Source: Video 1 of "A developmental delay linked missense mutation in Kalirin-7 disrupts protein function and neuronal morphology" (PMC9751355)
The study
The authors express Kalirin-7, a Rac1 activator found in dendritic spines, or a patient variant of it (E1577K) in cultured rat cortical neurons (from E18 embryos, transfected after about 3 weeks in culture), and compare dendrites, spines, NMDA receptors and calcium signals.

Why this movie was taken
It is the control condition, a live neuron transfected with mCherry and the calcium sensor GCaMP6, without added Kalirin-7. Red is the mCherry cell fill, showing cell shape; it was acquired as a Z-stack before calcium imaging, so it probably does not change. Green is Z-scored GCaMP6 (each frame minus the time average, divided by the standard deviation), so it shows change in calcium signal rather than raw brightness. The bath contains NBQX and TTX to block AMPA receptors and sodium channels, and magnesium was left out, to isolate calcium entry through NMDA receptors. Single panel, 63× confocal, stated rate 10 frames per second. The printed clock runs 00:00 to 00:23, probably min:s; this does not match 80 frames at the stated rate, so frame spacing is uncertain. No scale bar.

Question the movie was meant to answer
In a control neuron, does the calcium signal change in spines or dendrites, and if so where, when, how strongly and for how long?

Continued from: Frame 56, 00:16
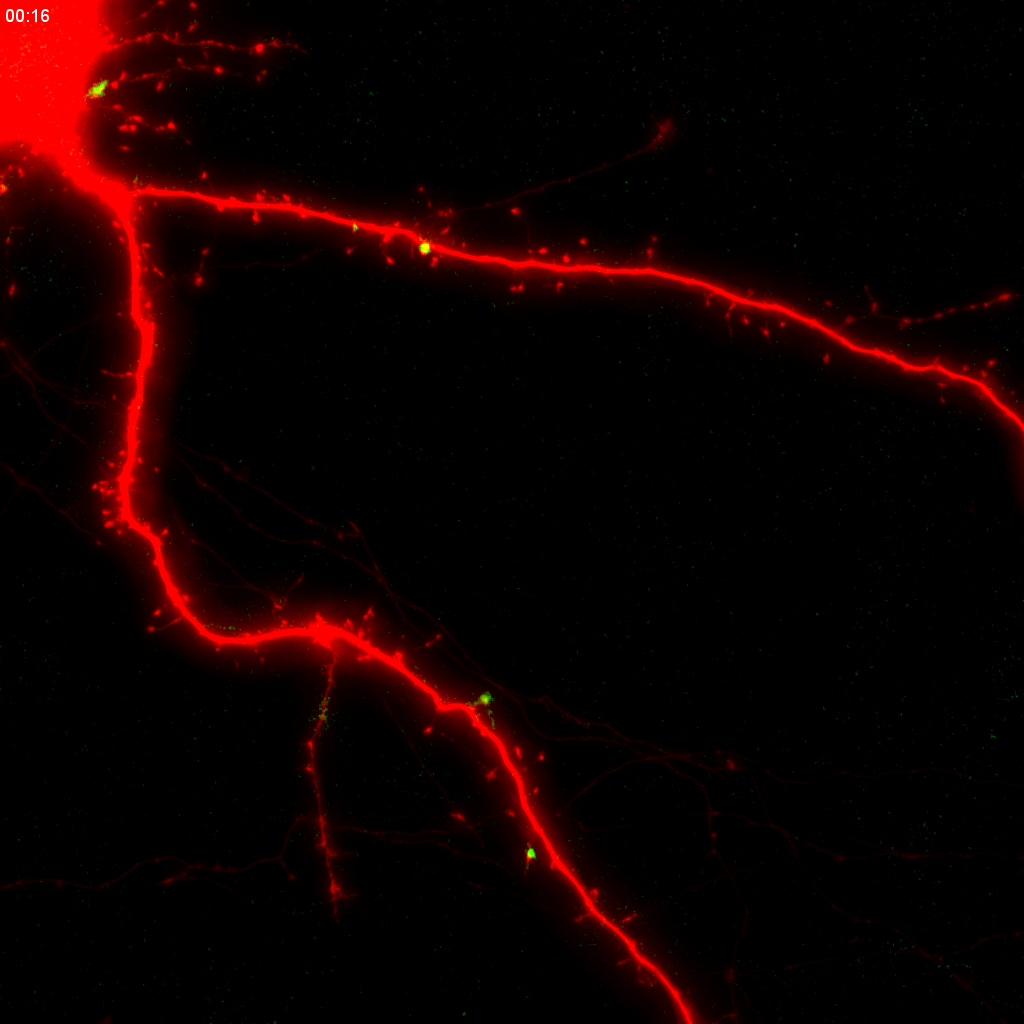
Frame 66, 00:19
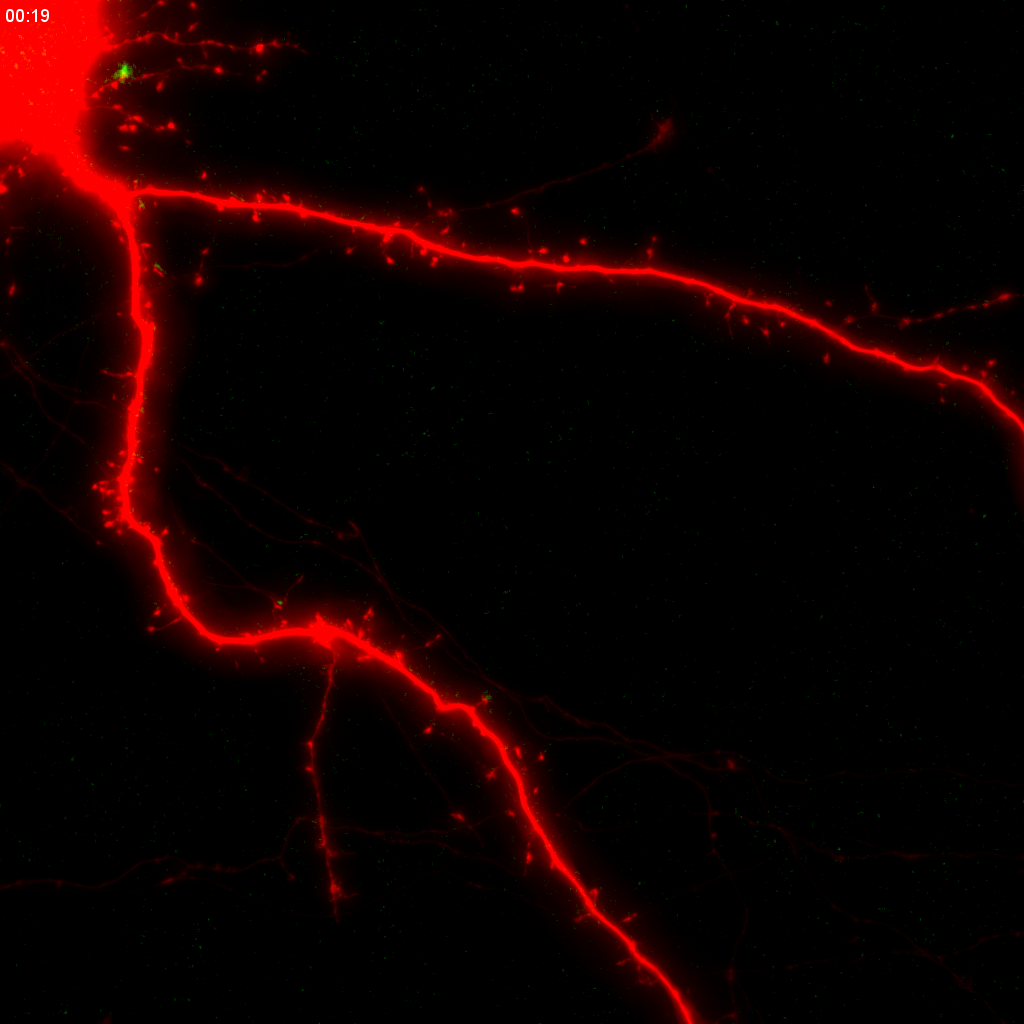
The kink spine on the distal first dendrite is driven for a third time after its calcium has fully cleared. Most sites active at 00:16 fall quickly, while the second dendrite's spine stays strong for one more frame. A short stretch of the first dendrite between the proximal segment and the bend lights and fades. The neuron then goes quiet for about a second and a half by the clock, its longest lull so far.

The kink spine then jumps from baseline to strong in one frame step, and the weak rises along its neck and its thin tail return with it, as at 00:09 and 00:16. A further glutamate release probably reopened its NMDA receptors. The neck signal fits calcium leaking toward the dendrite. Repeated pairing shows that the tail is linked to the head, perhaps as a fine process continuous with it, but the tail's foot has also lit alone, so it is not simply leak. Head, neck and tail rise together this time, so the delay seen at 00:16 may reflect that event's weaker start. By 00:19 only a trace remains.

The site on the second dendrite's proximal shaft edge rises alongside it and clears, again at the place active at 00:04, 00:10, 00:12 and 00:14, while the shaft between stays near average, so a shared spike is unlikely. A protrusion beside the soma has recently gained calcium; faint signals along the proximal first dendrite remain close to noise.

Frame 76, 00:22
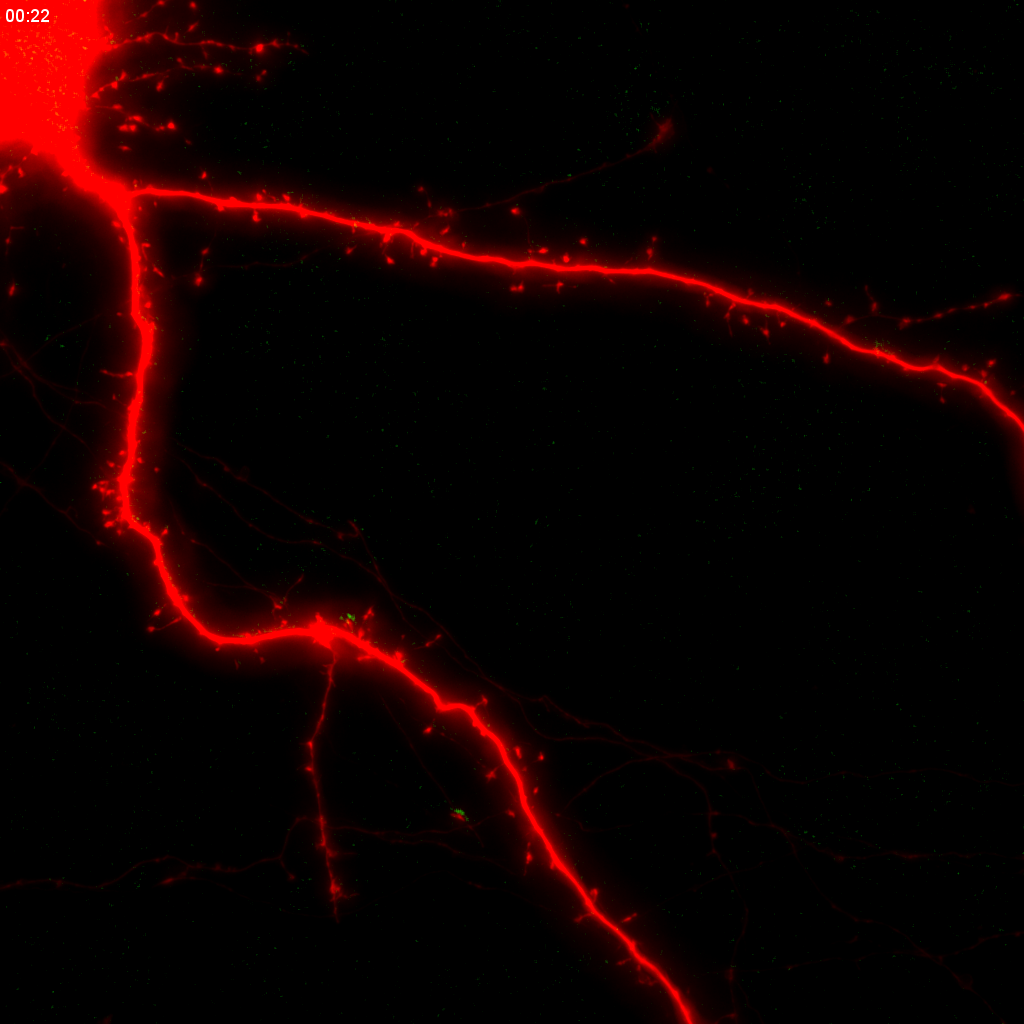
Calcium entry now clusters around the first dendrite's branch point, close enough in space and time to ask whether the sites influence one another. GCaMP6 rises in the shaft before the branch point, in the stretch that lit around 00:12, and in a tiny spot at the branch itself. The shaft signal then strengthens and elongates, mainly toward the branch point, as the branch-point spine active at 00:09 becomes strong. Gaps between the sites stay near average, so chance release onto separate NMDA receptors remains simplest; local depolarisation or glutamate spillover could still link them. The shaft rise dims along its length without reaching the branch, and by 00:22 only a weak trace remains in the spine, so it did not become a wave.

Earlier, a spine on the second dendrite jumped to strong, stayed compact over successive frames and faded beside a quiet shaft, as expected if its neck holds calcium in. Two soma-side protrusions then rose and cleared. The swelling on the thin process below the first dendrite, active around 00:12, has just gained calcium again, which supports a recurrent entry site there.

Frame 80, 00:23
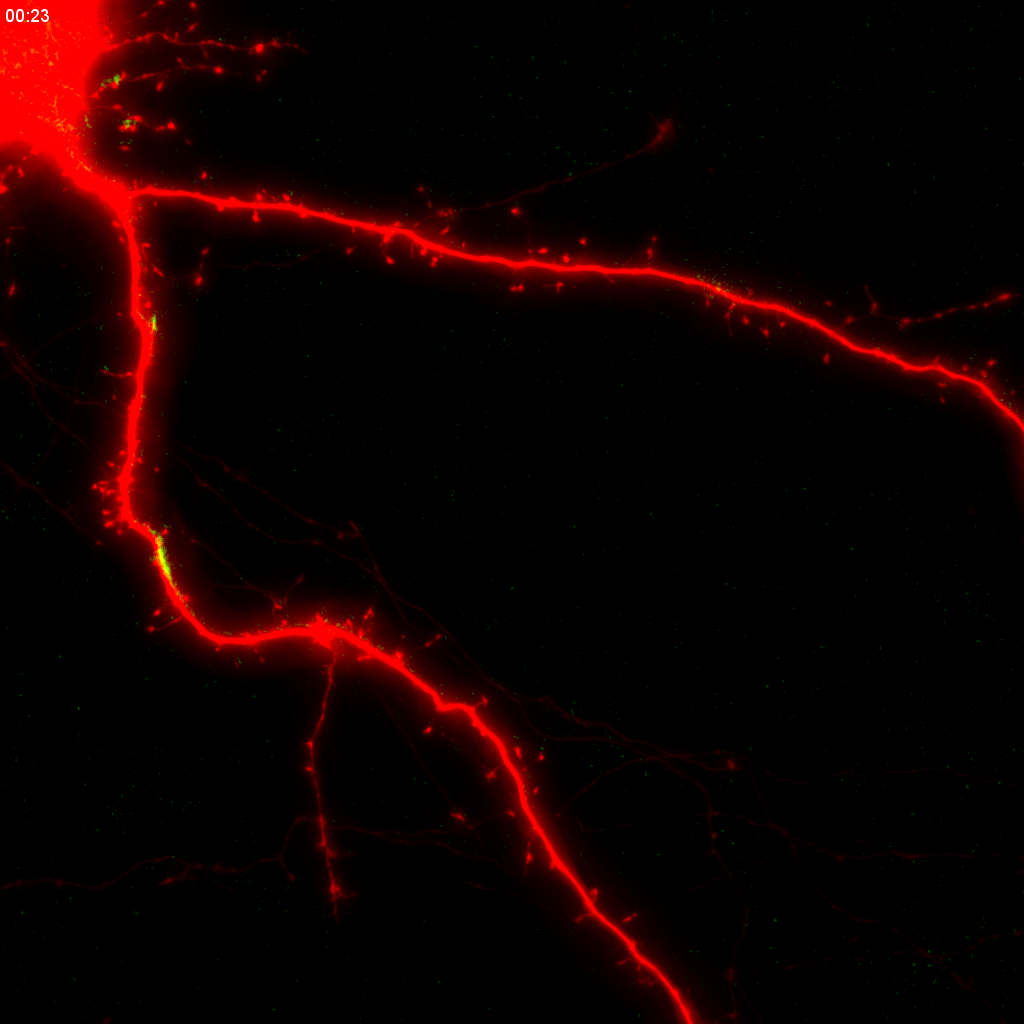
Calcium enters the first dendrite just past its bend and spreads along the shaft, the strongest shaft event since the one beyond the branch point. After the branch-point spine, the thin-process swelling and two brief distal sites fall quiet, GCaMP6 jumps here from baseline to a strong, already elongated rise within one frame step, then lengthens away from the soma. It lies just ahead of one of the stretches active around 00:12. NMDA receptors probably started it, with diffusion, and possibly store release or voltage-gated channels, widening it. A faint thread of signal along the shaft farther out was present before this event, so it is slow baseline change or slight drift rather than spread. This is not a dendrite-wide spike, but the movie ends before it clears.

A narrow spot on the edge of the dendrite's proximal segment also lights, beside rather than within the stretch active at 00:00, 00:03 and 00:15. Two soma-side protrusions rise separately, as does a diffuse, weak patch midway along the second dendrite where one appeared at 00:06. A faint patch at the soma's edge and sparse specks do not amount to a cell-wide rise.

Throughout, this control neuron shows brief, scattered, mostly unsynchronised calcium entry, usually at spines and sometimes in short shaft segments, and several sites are used repeatedly. Without an NMDA receptor blocker, that source remains inferred.

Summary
This cortical neuron receives glutamate mainly on dendritic spines. With TTX and NBQX present and magnesium omitted, vesicles released spontaneously can probably still open NMDA receptors and admit calcium one synapse at a time. In cultured hippocampal neurons under similar conditions, an NMDA receptor blocker removed nearly all such spine transients [PMC6541874]. GCaMP6 shows such local rises throughout. At 00:00 calcium is elevated at a spine-sized site and then a short segment of the proximal first dendrite; by 00:01 the second dendrite also has a distal patch. Lulls before 00:03, 00:06 and 00:18 are followed by scattered events. Around 00:07–00:09 a stubby spine on the second dendrite stays elevated while others clear quickly, and three distant spines then rise almost together beside quiet shaft. Around 00:12–00:13 two shaft stretches light in the same frame, then calcium extends along a thin process and a third stretch and fades. The spine at the kink of the distal first dendrite fires at 00:09, 00:16 and 00:18. At 00:23 a strong shaft event past the first bend is unfinished. No rise sweeps the dendrites or soma. Extrusion, uptake and diffusion probably contain each event.

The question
Yes: calcium changes in both compartments, mostly as compact rises at spines (00:00, 00:09) and less often along short shaft stretches (00:00, 00:12, 00:13, 00:23). Roughly a hundred separate rises stand out above noise, on both dendrites, beside the soma and in thin processes. Most last one to three frames, about 0.3–0.9 s if the clock is right; the longest, such as the stubby spine's, last about five frames. Onsets are only slightly more bunched than chance would give. The movie answers where and roughly when clearly, but strength and duration only partly. Z-scores measure change against each pixel's own variability and the strongest sites saturate, so they do not give comparable calcium amounts, and the clock disagrees with the stated rate. Without an NMDA receptor blocker here, the calcium source is inferred. One control neuron cannot show any effect of Kalirin-7.

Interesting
Some shaft rises lengthen and then stop (00:13, 00:21), fading along their length. Store release might widen an NMDA-triggered signal, though diffusion, voltage-gated channels or a shaft synapse could suffice. Other work disagrees: store release dominated such transients in hippocampal neurons kept in magnesium [PMC4534843], whereas blocking stores, AMPA receptors and L-type channels did not reduce spine transients without magnesium [PMC6541874]. Confidence in the spread is fairly high, in the mechanism low. Ryanodine or IP3 receptor blockers, and separately calcium-channel blockers, would test this.

Certain places recur: the edge of the second dendrite's proximal shaft (about five times), the kink spine (three), the proximal first dendrite's segment (00:00, 00:03, 00:15), and the thin-process swelling. Hippocampal synapses averaged about two events per minute in one study [PMC6541874], so several within 23 s suggests high release probability or receptor-rich sites. Confidence is moderate, because adjacent synapses may be mixed. Longer recordings with event counts against a random model, followed by presynaptic labelling, would help.

Spines differ in how they hold calcium: the stubby one stays elevated around 00:07–00:09, whereas the kink spine's rises come with weak signal along its neck and along a thin tail leaving by another route. Neck leak could explain the first, but the tail's foot once lit alone (00:06), so a fine process or neighbouring site is also possible. Confidence is low to moderate. Faster imaging of raw fluorescence, glutamate uncaging and super-resolved neck measurements could separate these.

